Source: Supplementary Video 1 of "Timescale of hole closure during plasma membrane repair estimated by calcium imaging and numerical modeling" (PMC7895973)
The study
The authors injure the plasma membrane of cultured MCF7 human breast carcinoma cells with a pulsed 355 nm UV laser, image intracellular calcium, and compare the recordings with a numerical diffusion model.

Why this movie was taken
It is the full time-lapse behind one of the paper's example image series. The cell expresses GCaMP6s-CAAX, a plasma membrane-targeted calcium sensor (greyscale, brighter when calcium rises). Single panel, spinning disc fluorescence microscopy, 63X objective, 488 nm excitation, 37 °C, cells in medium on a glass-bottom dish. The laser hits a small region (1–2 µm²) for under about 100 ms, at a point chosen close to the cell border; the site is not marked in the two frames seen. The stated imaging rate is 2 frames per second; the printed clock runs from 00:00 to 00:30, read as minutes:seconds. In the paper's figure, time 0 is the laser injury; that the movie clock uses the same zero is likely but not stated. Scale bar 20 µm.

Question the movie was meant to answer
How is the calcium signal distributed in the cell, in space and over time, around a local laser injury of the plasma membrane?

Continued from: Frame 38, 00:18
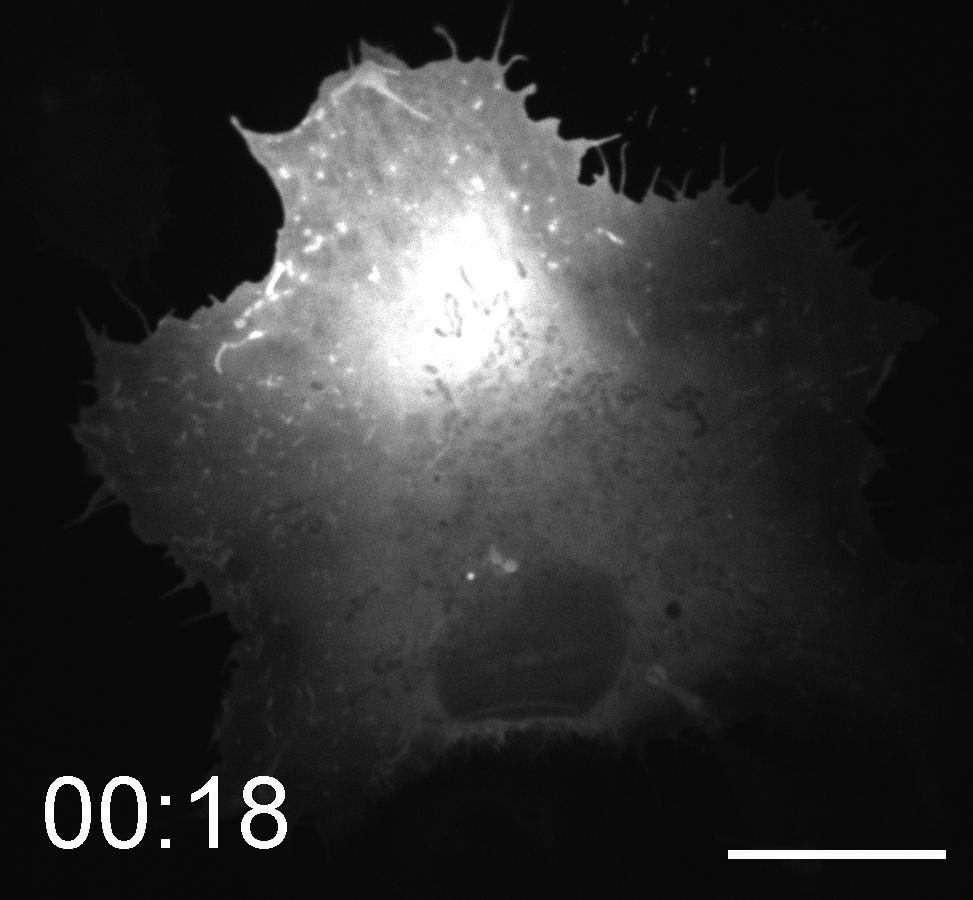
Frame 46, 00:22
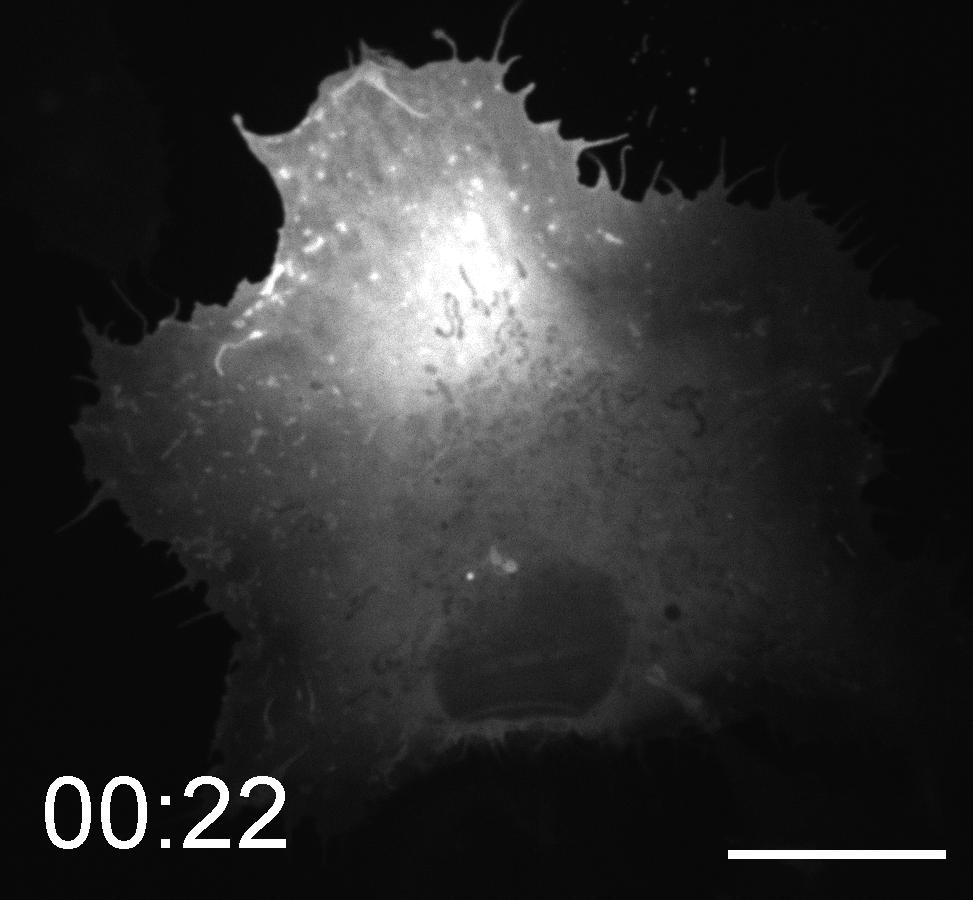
The cell keeps clearing calcium slowly and in place, with no sign of a second influx or a wave. Over about 4 s, the strongest GCaMP6s-CAAX zone dims gradually and draws in by roughly 2-3 µm on its inner and outer flanks, but less toward the wound, while the lobe fades slightly. The decline has now lasted some 10 s, longer than the second or so GCaMP6s typically takes to release calcium, so slow unbinding alone is an unlikely explanation. Free calcium probably falls slowly because buffers return what they bound as pumps remove it; a small leak through a mostly sealed wound remains possible.

The clearest mitochondrial rods become easier to trace and keep their shapes and positions, so calcium has caused no widespread fragmentation here. Membrane spots persist in the lobe, while the distant lobes and the cytoplasm around the nucleus stay near rest.

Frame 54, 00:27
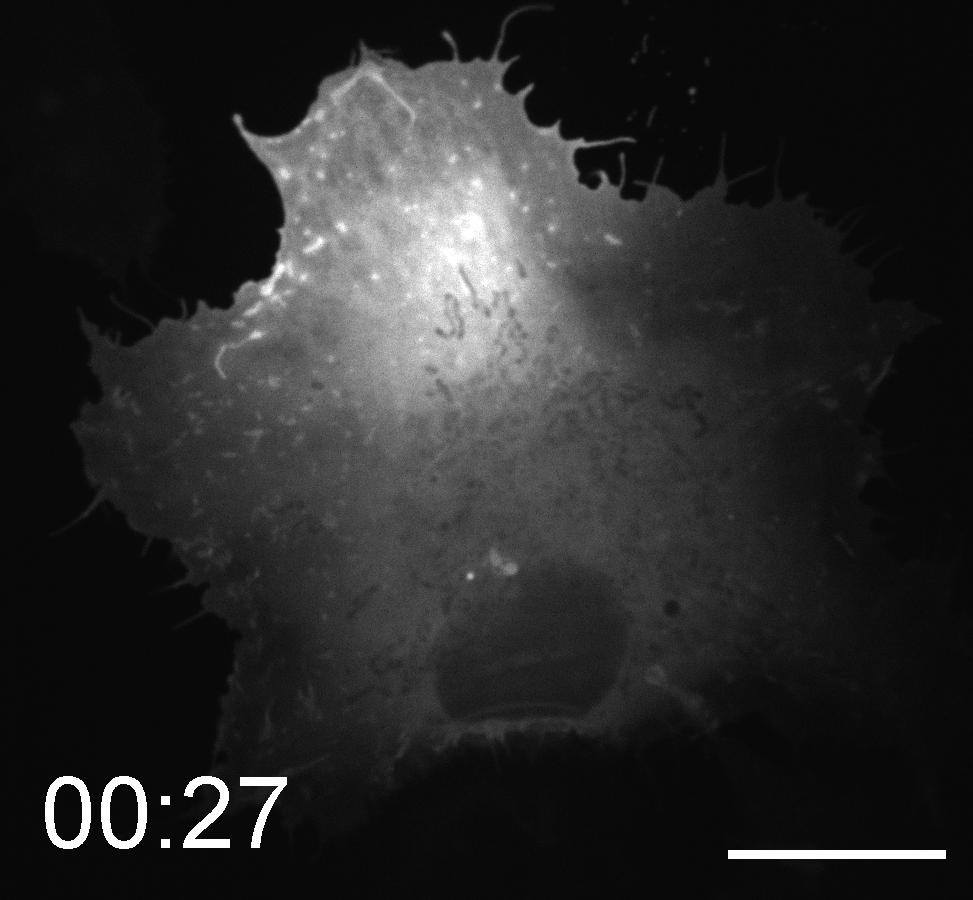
The cell is still bringing calcium down slowly and in place, about 15 s into recovery, with no second influx. The GCaMP6s-CAAX core at the lobe's base dims steadily and draws in by a couple of micrometres from the nucleus-facing side and both flanks, while the lobe fades more slightly. Relative to rest, the rise is now nearly even through the lobe, with no peak or steeper gradient at the injured margin. As a continuing leak should keep calcium highest there once the sensor leaves saturation, this fits a mostly sealed wound, though a small leak balanced by pumps is not excluded. The long tail probably reflects buffers, including the sensor itself, handing calcium back as pumps and organelles remove it.

The lobe stays brighter than the rest of the cell, so recovery is incomplete. The clearest mitochondria near the core keep their outlines and positions, giving no sign of widespread calcium-driven swelling or fragmentation. At the lobe tip, the long fold or fibre running inward from the probable wound becomes kinked, and filopodia along the margin bend or straighten, so the cortex keeps remodelling. The distant lobes and the cytoplasm around the nucleus remain near rest.

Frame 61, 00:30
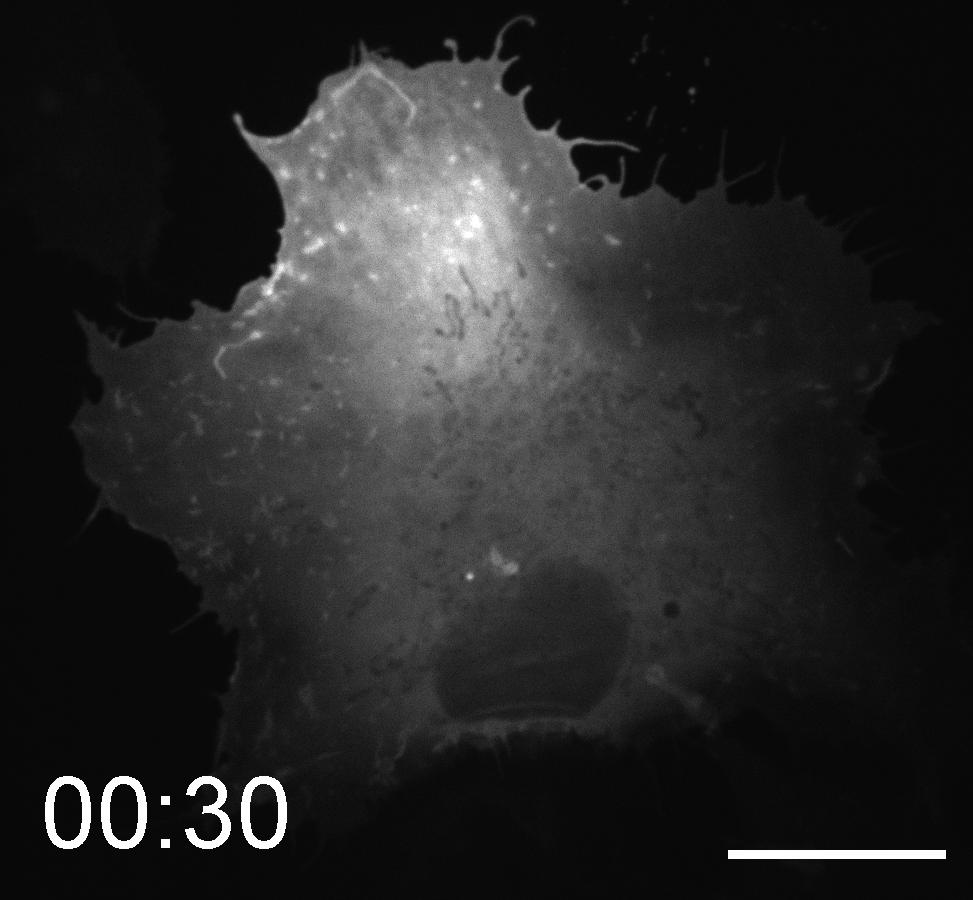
The cell ends the recording still clearing calcium, with the strong response confined to the injured lobe and its base. Over the last 3 s or so, GCaMP6s-CAAX fades gradually across the core and slightly in the rest of the lobe, which is still some four times brighter than at rest. No new focus appears at the wounded margin, and the relative rise there is no higher than elsewhere in the lobe, so influx has probably fallen to little or nothing. Buffers returning bound calcium, or a tiny residual leak, could explain why the lobe remains brighter than at rest after 30 s. Away from the lobe's base, where the core looked brightest, the relative rise does not exceed the lobe's own, and at the base itself it is now lower, so the bright core probably reflected sensor-rich cytoplasm rather than a calcium source. Across the movie, a fast, steadily decelerating entry followed by decay in place fits buffered diffusion and removal better than a regenerative ER wave, though it does not exclude limited local release.

The clearest mitochondria in the core keep their outlines and positions. A filopodium near the lobe tip curls and another on the far side of the cell disappears from view, so margin remodelling is not limited to the calcium-rich region. The sensor is largely excluded from the nucleus, so it cannot report nuclear calcium.

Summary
A resting cell keeps cytosolic calcium thousands of times below outside levels, so a membrane hole admits calcium until it is sealed, while buffers, pumps and organelles limit its spread. At 00:00, GCaMP6s-CAAX reports rest. Half a second later, calcium enters near the tip of one lobe, around a star of membrane folds that probably marks the wound. The front of strong signal (threefold above rest) reaches about 13 µm from the margin by 1.5 s (clock 00:01), 22-23 µm by 00:04 and 31-33 µm by 00:10. It slows steadily, with distance growing roughly as the square root of time over the first several seconds. Such spread fits buffered diffusion better than a regenerative ER wave, though limited local release remains possible. A surge that the brightest zone seems to make around 00:06-00:07 comes from the display reaching its ceiling over cytoplasm that was already bright at rest.

The lobe dims slowly from the first seconds. From about 00:11 the bright zone also shrinks in place, while a weak rise still widens around one shoulder until about 00:15. There is no second influx. Influx has therefore probably weakened, most simply because the wound has resealed, but neither the hole nor repair proteins are visible. At 00:30, the lobe is still some four times brighter than at rest, so recovery is incomplete. The clearest mitochondria near the core keep their outlines throughout.

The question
The calcium signal is strongly local and transient. It starts just inside the injured lobe's margin (frame 2, clock 00:00), fills the lobe (00:04), reaches its base and adjoining cytoplasm (00:10), then declines there (00:18-00:30), while distant lobes stay near rest. The brightest zone moves inward and ends at the lobe's base, but relative to rest the rise is nearly even through the lobe, about seven to eight times at first, and falls off inward. By 00:30 it is no higher at the wounded margin than deeper in the lobe, which argues against a large continuing leak.

The movie answers this clearly for pattern and timing, but only partly for concentration. In the study's companion simulation, calcium stays highest at the hole until it closes near 6 s and then flattens; the nearly even lobe seen here is what a saturated sensor would show over such a gradient, so the movie cannot time closure by itself. Display clipping and uneven thickness also separate brightness from calcium. The wound is unmarked, the sensor is largely excluded from the nucleus, and half-second sampling misses the first influx.

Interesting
1. Cytoplasm near the tip brightens as the front passes, then dims by a tenth or more within about two seconds, although the wound is probably still open. Calcium may overshoot before slower buffers or mitochondria take it up, or the sensor may dim at very high calcium or lower pH. Sure of the dimming, unsure of the cause. Test: a low-affinity calcium sensor beside a calcium-insensitive reference protein and a pH sensor.

2. The margin and the star of folds keep remodelling. Two short side filopodia vanish by 00:04, the lobe's side margin is scalloped with a pointed corner by 00:10, an arm of the star lengthens inward by about 3 µm by 00:20, the thin flap beside it folds back around 00:15-00:20, and a shoulder filopodium lengthens by 00:30. Myosin may pull the edge in between adhesions, leaving retraction fibres rather than growing filopodia. Fairly sure of the shape changes, though distant filopodia also move. Test: myosin inhibition with actin and adhesion markers.

3. One long membrane streak near the tip shortens into a spot between 00:04 and 00:10, and folds at a shoulder look beaded, while streaks in the opposite lobe stay elongated. Many of the flooded lobe's spots were already compact at rest, and one cluster there ends as a streak, so general vesiculation is not shown. Low confidence in a calcium effect. Test: a calcium-insensitive membrane marker, wounding without external calcium, and dynamin or actin inhibitors.

